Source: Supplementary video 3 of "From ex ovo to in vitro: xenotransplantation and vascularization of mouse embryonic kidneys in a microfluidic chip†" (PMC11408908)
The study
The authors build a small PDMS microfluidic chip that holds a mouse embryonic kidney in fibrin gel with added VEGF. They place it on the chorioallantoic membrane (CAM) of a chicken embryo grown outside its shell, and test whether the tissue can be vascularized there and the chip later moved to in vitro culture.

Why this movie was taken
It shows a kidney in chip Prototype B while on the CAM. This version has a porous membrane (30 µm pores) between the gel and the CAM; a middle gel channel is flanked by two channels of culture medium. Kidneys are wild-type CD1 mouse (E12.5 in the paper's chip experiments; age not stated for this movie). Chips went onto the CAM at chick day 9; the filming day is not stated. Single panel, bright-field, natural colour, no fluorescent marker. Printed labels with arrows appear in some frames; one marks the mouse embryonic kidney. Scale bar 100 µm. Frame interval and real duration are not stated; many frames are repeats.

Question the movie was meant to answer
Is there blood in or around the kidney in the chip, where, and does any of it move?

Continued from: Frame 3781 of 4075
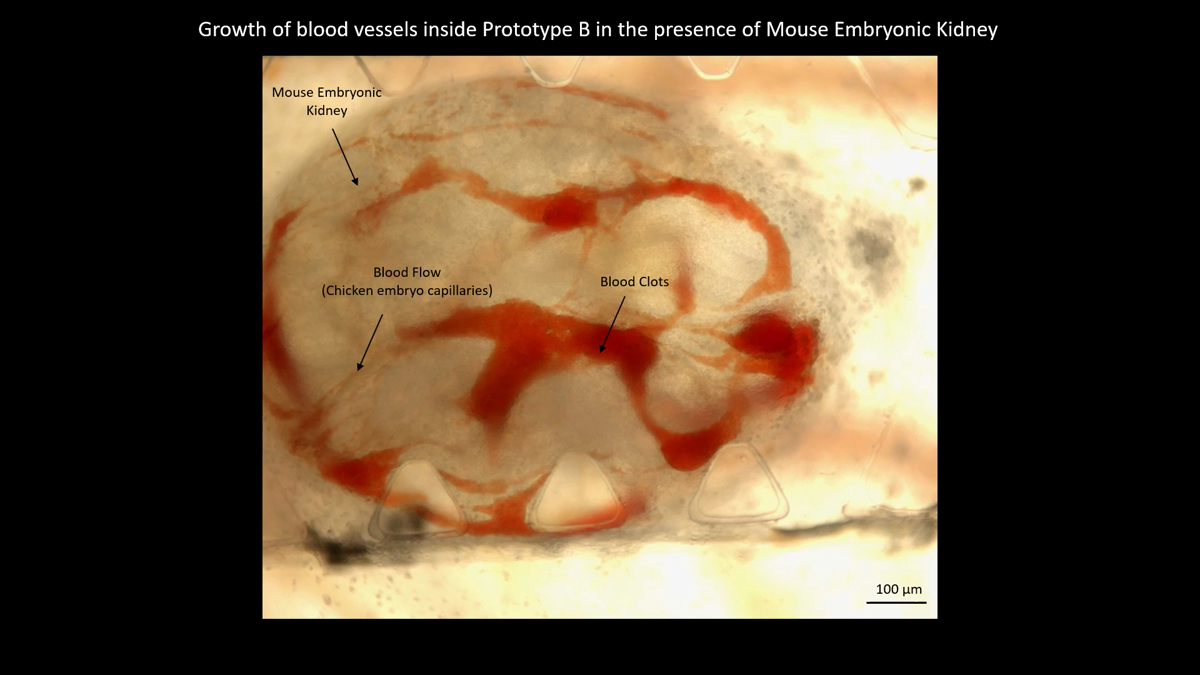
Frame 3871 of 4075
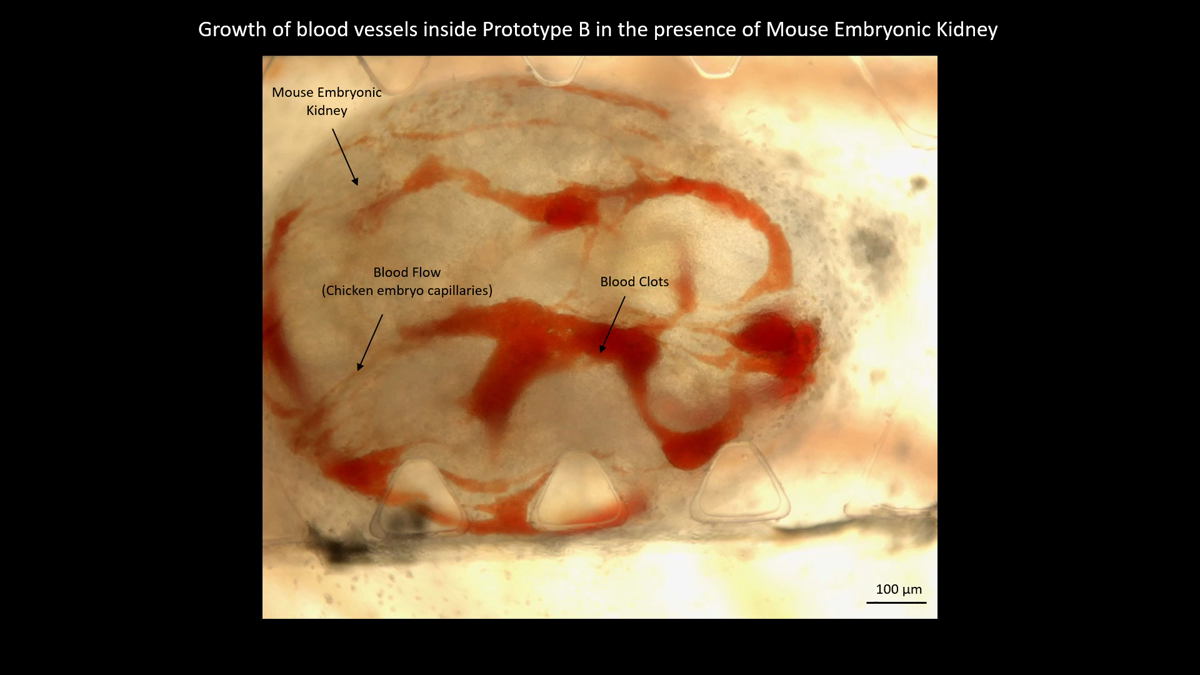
The kidney's flow continues unchanged for as long as the movie still shows it live. Until about frame 3844 red cells keep moving along the labelled track and its side branch toward the central blood, and inward from the outer rim. After that the picture is a held still, so the halt of cells there is not a halt of the circulation.

In the live part the central pool, its pale specks and tapering limb, and the mesh between the pillars keep their form. Kidney, blood and pillars shift together by about 3 µm, consistent with slight movement of the preparation. So short a live stretch adds little to the case for stasis in the pool.

The strands of the labelled track are pale because the vessel is narrow and holds few red cells at a time, which is also why passing cells can be seen there and not in the thick central blood.

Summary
The explanted kidney depends on chick CAM vessels reaching it through the porous membrane, with fibrin as scaffold and VEGF as a growth cue, and probably joining its own endothelium. From frame 1 it is already rich in blood, which curves around pale lobules in thin outer tracks, broad central spaces up to roughly 85 µm wide, and a mesh between the pillars.

The movie shows a working circulation in an established vessel pattern, not its growth: no vessel visibly sprouts, fills, drains or leaks. From about frame 30, when the opening still ends, to about 3844, when the picture freezes, red cells stream through narrow vessels without reversing. The wide central blood stays fixed, with the same outline, specks and tapering limb.

Kidney, blood and pillars move together, swaying by several micrometres and drifting about 20 µm in all, from embryo movement or stage drift. This is separate from flow. Real elapsed time is unknown, so speeds can be given only per movie frame: about 65–95 µm per 100 frames in the side branch of the labelled track.

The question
Yes: there is blood in and around the kidney, and some of it moves. Blood lies between the lobules, along the margin and between the pillars, while the medium channel beside it stays clear.

It moves in narrow vessels: along the labelled track from the side margin toward the central blood; in a branch that joins it; in two marginal capillaries that merge under the outer rim and turn inward; in an opposed pair crossing a small lobule beside the clot; along the edge of a larger track near the outer end; and through part of the mesh between and behind the pillars. It does not visibly move in the central pool, which the authors label as clots, or in the scalloped mass at the outer end. That fits stasis, but does not prove clotting, and very dense blood could hide slow movement. Sustained one-way flow points to the chick heart; bright-field cannot show whether chick or mouse endothelium lines the vessels. In other CAM-grafted mouse kidneys, dye injected into the host reached mouse vessels (PMC9277080).

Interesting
First, wide vessels stall while adjoining capillaries flow. Cells pass the faint end of the tapering limb without visibly entering it. Perhaps dilated spaces lost their outlets or clotted, and flow took the open capillaries. The contrast is clear, the cause a guess. Fibrin staining, and dye injected into a CAM vein and followed over time, would test it.

Second, near that limb's end streams part in two directions, whereas under the outer rim streams merge. These may be a feeding and a draining site. Confidence in the directions is good, in artery or vein low. Confocal sections after dye injection, with species-specific endothelial labels, would distinguish them. Blurred blood-filled bands beneath the gel, which flicker as flowing vessels do, are probably CAM vessels, but no connection to the kidney is seen.

Third, a granular halo with a few dark clumps occupies the gel around the outer end. Its clumps stay within about 1 µm of their places relative to the kidney, so no cells are seen migrating during filming. It could be stromal cells that left the explant earlier, dying cells or debris. Stromal markers, cleaved caspase-3 and species-specific nuclear staining, plus longer time-lapse, would help.

